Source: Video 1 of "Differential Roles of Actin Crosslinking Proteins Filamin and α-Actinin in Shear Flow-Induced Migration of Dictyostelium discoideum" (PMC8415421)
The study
The authors expose single Dictyostelium amoebae to fluid shear flow and test whether two proteins that crosslink actin filaments, filamin (ddFLN) and α-actinin (ddACTN), take part in how cells respond to this mechanical stimulus.

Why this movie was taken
It is the first look at the two proteins themselves in wild-type cells given one short pulse of flow. Left panel: a cell expressing mCherry-tagged ddFLN. Right panel: a cell expressing mCherry-tagged ddACTN. Grey level is mCherry fluorescence, so brighter means more tagged protein. Epifluorescence, 63x oil objective, one frame every 3 s, 20 frames. The printed clock (min:s) runs from -00:12 to 00:45. Flow at about 45 dyn/cm2, from right to left, is applied at time 0 for 2 s. The focal plane can shift slightly in the frame just after the pulse. No scale bar is printed in the frames shown.

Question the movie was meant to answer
Does the distribution of each crosslinker within the cell change after a brief pulse of shear flow, and if so where and when?

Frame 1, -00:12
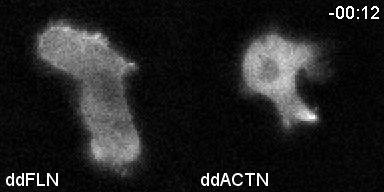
Each amoeba is shaped by an actin cortex under its membrane: Arp2/3-driven networks push out pseudopods, while myosin II contracts the rear and flanks. Crosslinkers set how this meshwork carries load. In Dictyostelium, filamin is a long, flexible V-shaped dimer that holds filaments at wide angles, and α-actinin is a short antiparallel rod that packs them more closely. Both bind and release actin within seconds or less, so a large cytosolic pool can be redistributed when new filaments form or existing ones come under strain. The 2 s pulse will test whether force, arriving from the right, changes where each one binds.

Before flow, both cells are already polarized without that cue. In the elongated ddFLN cell, filamin is mostly cytosolic, with modest enrichment at the corners of the lower end and in small projections along the upper, flow-facing flank. In the other cell, α-actinin fills the cytoplasm and is concentrated at the tip of one narrow protrusion, probably a dense actin network, although local thickness can also brighten an epifluorescence image. The dim round region in its body is probably the nucleus or a vacuole that excludes the protein. One frame cannot show whether these ends are advancing or retracting.

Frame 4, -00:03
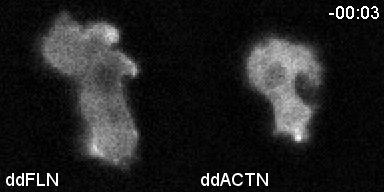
Still without flow, both cells are crawling and remodelling their edges, and the crosslinkers move with that activity within seconds. The ddFLN cell shifts toward its upper end while its lower end slowly draws in, so the lower end is probably the rear. It pushes two projections out of its flow-facing flank: a small bump swells into a rounded lobe and a thin spike thickens into a blunt one, both with filamin concentrated toward their tips. That fits filamin binding newly assembled, probably Arp2/3-branched, actin; in unstimulated cells filamin marks both new pseudopods and the general cortex (PMC2275727). A pointed protrusion also rises at the top with little filamin. At the lower end, filamin persists at one corner but comes and goes at the other.

The ddACTN cell advances the opposite way. It gives up its narrow protrusion and extends the adjacent lower edge as a broad lobe. α-Actinin fades from the old tip, appears along the new margin, and then gathers in one spot at its lower corner, probably by unbinding and rebinding as one actin network disassembles and another grows. A fainter arm, perhaps raised off the substrate, curls toward this lobe.

So local enrichment alone cannot be taken as a flow response. Filamin's share of bright edge is also already rising, so the pulse must change this spontaneous trend, not merely coincide with it.

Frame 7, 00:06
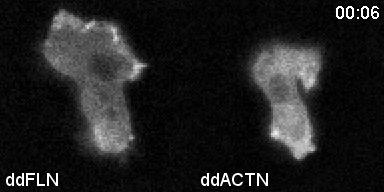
Within 6 s of the pulse, filamin spreads from isolated projection tips into a thin, patchy cortical band around the upper part of its cell. At 3 s it already lines the top corner and the blunt upstream projection; by 6 s it runs along much of the flow-facing flank, where the notch between the two projections has filled out, while the focus at the lower corner has become diffuse. The share of the cell edge clearly brighter than the interior rises from about 10% at 0 s to 24%, a steeper climb than before flow. This probably reflects cytosolic filamin binding new or strained cortical actin. A sudden chemoattractant stimulus also enriches cortical actin within seconds (PMC3795335), but actin is not labelled here.

α-Actinin forms no continuous rim, but by 6 s it brightens at several edge sites at once: the downstream lower corner, the newly extended lower tip, the flow-facing margin beside it and the end of the curled arm. These spots cover little of the edge, about 3% against at most 1.4% before flow. The 3 s view is softer and the 6 s view sharper, so refocusing could exaggerate the change, and each site is also changing shape. Filamin gives the stronger case for a flow response; a small α-actinin response with the same timing is possible.

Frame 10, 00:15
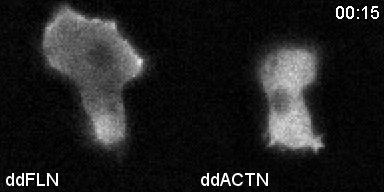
The filamin response spreads around the whole upper body, peaks about 9–12 s after the pulse, and then begins to reverse. At 9 s filamin lines the downstream flank as well as the flow-facing one, and by 12 s about 40% of the cell edge is clearly brighter than the interior. The interior dims to its lowest level at 9–12 s, consistent with cytosolic protein being drawn onto the cortex, although some dimming began before flow and spreading of the upper body could add to it. By 15 s the rim is thinner and the interior brighter again, leaving the strongest focus at the upstream corner. Binding on both flanks argues against a response confined to the flow-facing membrane; a signal-driven burst of cortical actin assembly is likelier, though drag on an attached cell could strain the cortex widely. The narrowing lower end retracts quickly, most clearly between 6 and 9 s, and holds diffuse filamin without a rim, as expected of a contracting, thickening rear.

α-Actinin edge bands are clearest at 9 s, under the curled arm and along the lower downstream margin, then mostly fade by 12 s, earlier than the filamin rim. Meanwhile the arm merges into a rounded lobe and the lower end flattens into a broad base with a small upstream spike. This timing could reflect flow, but the bands stay tied to reshaping edges.

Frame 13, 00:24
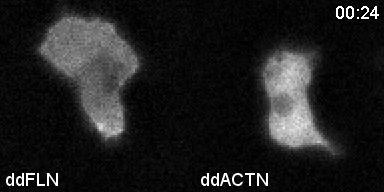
Filamin has now left the upper cortex, completing a transient binding cycle. The rim and its last upstream focus fade sharply by 18 s, and by 21 s the upper body is almost evenly filled, as expected if filamin returns to the cytosol when its cortical actin network disassembles. The cell's footprint also shrinks by about a tenth between 15 and 21 s, mainly at the lower end, so thickening probably adds to the brighter interior. But the rim itself dims while the upper outline is largely kept, so release from the cortex explains the loss better than withdrawal of a projection.

The narrow lower end finishes a retraction that has carried it about a sixth of the cell's original length since the pulse. There the diffuse filamin condenses into a downstream-side focus at 21 s, then a short band around the tip by 24 s. This is probably a contracting rear where filamin crosslinks actin under myosin II tension. Because this end was already drawing in before flow, and filamin sat at its corners then, neither needs to be a response to the pulse.

α-Actinin stays mostly cytosolic with no rim. The upstream spike lengthens into a thin taper, but its bright tip fades, so either extension continues without α-actinin enrichment there or the tip is lifting out of focus.

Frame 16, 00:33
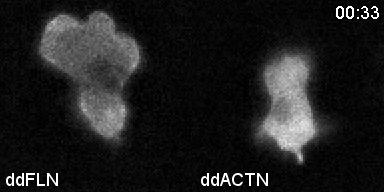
Filamin returns to the upper cortex, now alongside protrusion, so the release by 21–24 s did not end its activity there. By 27 s a thin filamin rim and small foci line the upper margin before its outline changes much; by 30 s this margin has pushed out three rounded lobes. At 33 s filamin marks mainly the outer edges of the two side lobes, while the middle one is weakly lined; about 20% of the cell edge is bright, half the earlier peak. It probably binds actin networks building these pseudopods. Chemoattractant triggers a similar sequence in actin, an early peak near 12 s and a second at 20–25 s with pseudopod extension (PMC3795335), but spontaneous activity could also explain this second phase. The lower end stops retracting: its band disperses and it widens as a waist tightens above it, as if a local constriction were pressing cytoplasm into it.

α-Actinin still forms no cell-wide rim. The upstream taper reaches its longest at 27 s, then withdraws or lifts out of focus, while α-actinin gathers in a spot at the lower margin at 27 s, before a thin spike grows there. The downstream corner also spreads. α-Actinin thus continues to follow local edge remodelling.

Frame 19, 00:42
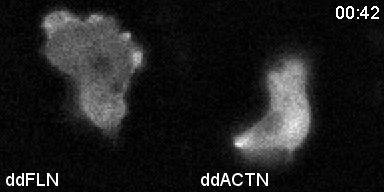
The filamin cell has gone from broad pseudopod margins to small, separate projections, as before flow, though more of its edge is still bright than then. Filamin strengthens along both side lobes at 36 s, then breaks into patches. By 42 s it is concentrated in four small bumps: the downstream corner, the top, and two on the flow-facing side. Each is probably a local actin network recruiting filamin from the cytosol. The lower end loses its remaining edge signal, draws in a little further and tapers, while the waist fills out, so the constriction was temporary, perhaps because contraction there eased.

α-Actinin now marks a new protrusion, about as strongly as it marked tips before flow. The downstream corner extends by 36 s while still dim and blurred; its tip brightens at 39 s and is intense by 42 s, as the lower spike fades. The arm advances at a steady rate throughout, so α-actinin probably loads onto a dense actin network as it matures and is not what starts the extension, though the tip also comes into focus over these frames, which could create the delay. The arm points downstream, but 40 s after flow and with similar pre-flow tips, it is weak evidence for a flow response.

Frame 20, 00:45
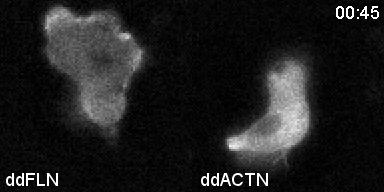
Α-Actinin now travels with an advancing pseudopod. The downstream arm lengthens and its end broadens, while the focus spreads from a point into a cap across the new tip. Because the enriched tip is still moving, the protein probably keeps rebinding to actin as it assembles, rather than marking a network that has stopped growing. The lower spike is reduced to a faint thread, perhaps a retraction fibre. The dim region beside the arm is sharper, probably through focus or repositioning of a nucleus or vacuole.

Filamin continues to trade places between small projections: it lines the rounded downstream corner, brightens at one flow-facing bump and fades from the larger one below. The lower end tapers into a dim tail without filamin enrichment.

Overall, filamin shows the clearer flow-timed response, a cortical rim peaking at 9–12 s and lost by 21–24 s. α-Actinin brightened briefly at several edge sites at 6–9 s, but otherwise follows local protrusions. This matches their usual distributions: in unstimulated cells filamin lines the general cortex, while α-actinin enters new pseudopods but not the peripheral cortex (PMC2275727). With one cell each, the difference in response to flow remains provisional.

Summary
Crosslinkers exchange between the cytosol and actin networks, so their location can track remodelling of a Dictyostelium cortex. Before flow (-00:12 to -00:03), filamin gathered in small upper projections and at lower-end corners, while α-actinin moved between protrusion tips. After the 2 s pulse, filamin lined the upper cortex in patches by 6 s and covered both the flow-facing and downstream flanks at 9 s as the interior dimmed. The rim peaked at about 9–12 s, when roughly 40% of the cell edge was clearly brighter than the interior against 4–10% through 0 s, thinned by 15 s and was gone from the upper body by 21–24 s. The simplest explanation is temporary recruitment from the cytosol onto cortical actin, although actin is not labelled and changes in cell thickness add to the interior's dimming and recovery. The lower end, already drawing in before flow, retracted like a rear until about 21 s. Filamin returned from 27 s with three lobes visible by 30 s, then broke into small foci by 42 s. α-Actinin brightened at several edge sites at 6–9 s, but mainly followed changing edges, ending as a cap on an advancing downstream arm at 42–45 s.

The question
The movie answers this partly. For filamin, yes: its distribution changes from isolated foci to a broad cortical rim around the upper body, starting within 3–6 s, strongest at 9–12 s and reversed by 21–24 s. The frames at -00:12, 00:06 and 00:24 show before, onset and loss; 00:09 shows both flanks lined. Bright edge was already increasing slowly before flow, but not fast enough to account for the rim. For α-actinin, the answer is unclear: edge spots at 6–9 s share the timing of filamin's rise but cover only about 3% of the edge, mostly fade by 12 s and coincide with reshaping and refocusing; its tip focus at 42–45 s resembles tips before flow. The contrast fits their distribution without flow, where filamin lines the general cortex and α-actinin enters new pseudopods but not the peripheral cortex (PMC2275727). One cell each, a short baseline, possible focus shifts and no unstimulated control leave causation and the difference between the proteins provisional.

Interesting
First, filamin binds the downstream flank as well as the flow-facing one, while the narrow lower end lacks a rim. This could mean a cell-wide signal acts on a cortex whose rear is less responsive. In another movie of the study, filamin without its actin-binding domain also forms a transient rim at 6–12 s in a wild-type cell, but not in a filamin-null cell. It probably reaches the cortex by pairing with endogenous filamin, which would make actin binding by the pair important; the null cell is rounder, which could hide a faint rim. I am moderately sure of the pattern, less of the cause; reversing the flow relative to cell polarity, with an actin label and a cytosolic reference, would test it.

Second, filamin returns at 27–33 s as lobes form, at about half its peak extent. This could be a second, protrusive phase like that after chemoattractant, where actin peaks near 12 s and again at 20–25 s (PMC3795335), or spontaneous activity. My confidence is low; many pulsed and mock-pulsed cells, with Arp2/3 inhibition, would separate these.

Third, α-actinin brightens at the downstream arm's tip only after it extends (36–42 s), while the arm advances steadily and the earlier upstream taper lengthened as its tip dimmed. α-Actinin may load onto maturing networks rather than start extension. My confidence is low to moderate because focus changed; confocal or TIRF imaging with an actin label would measure the delay.

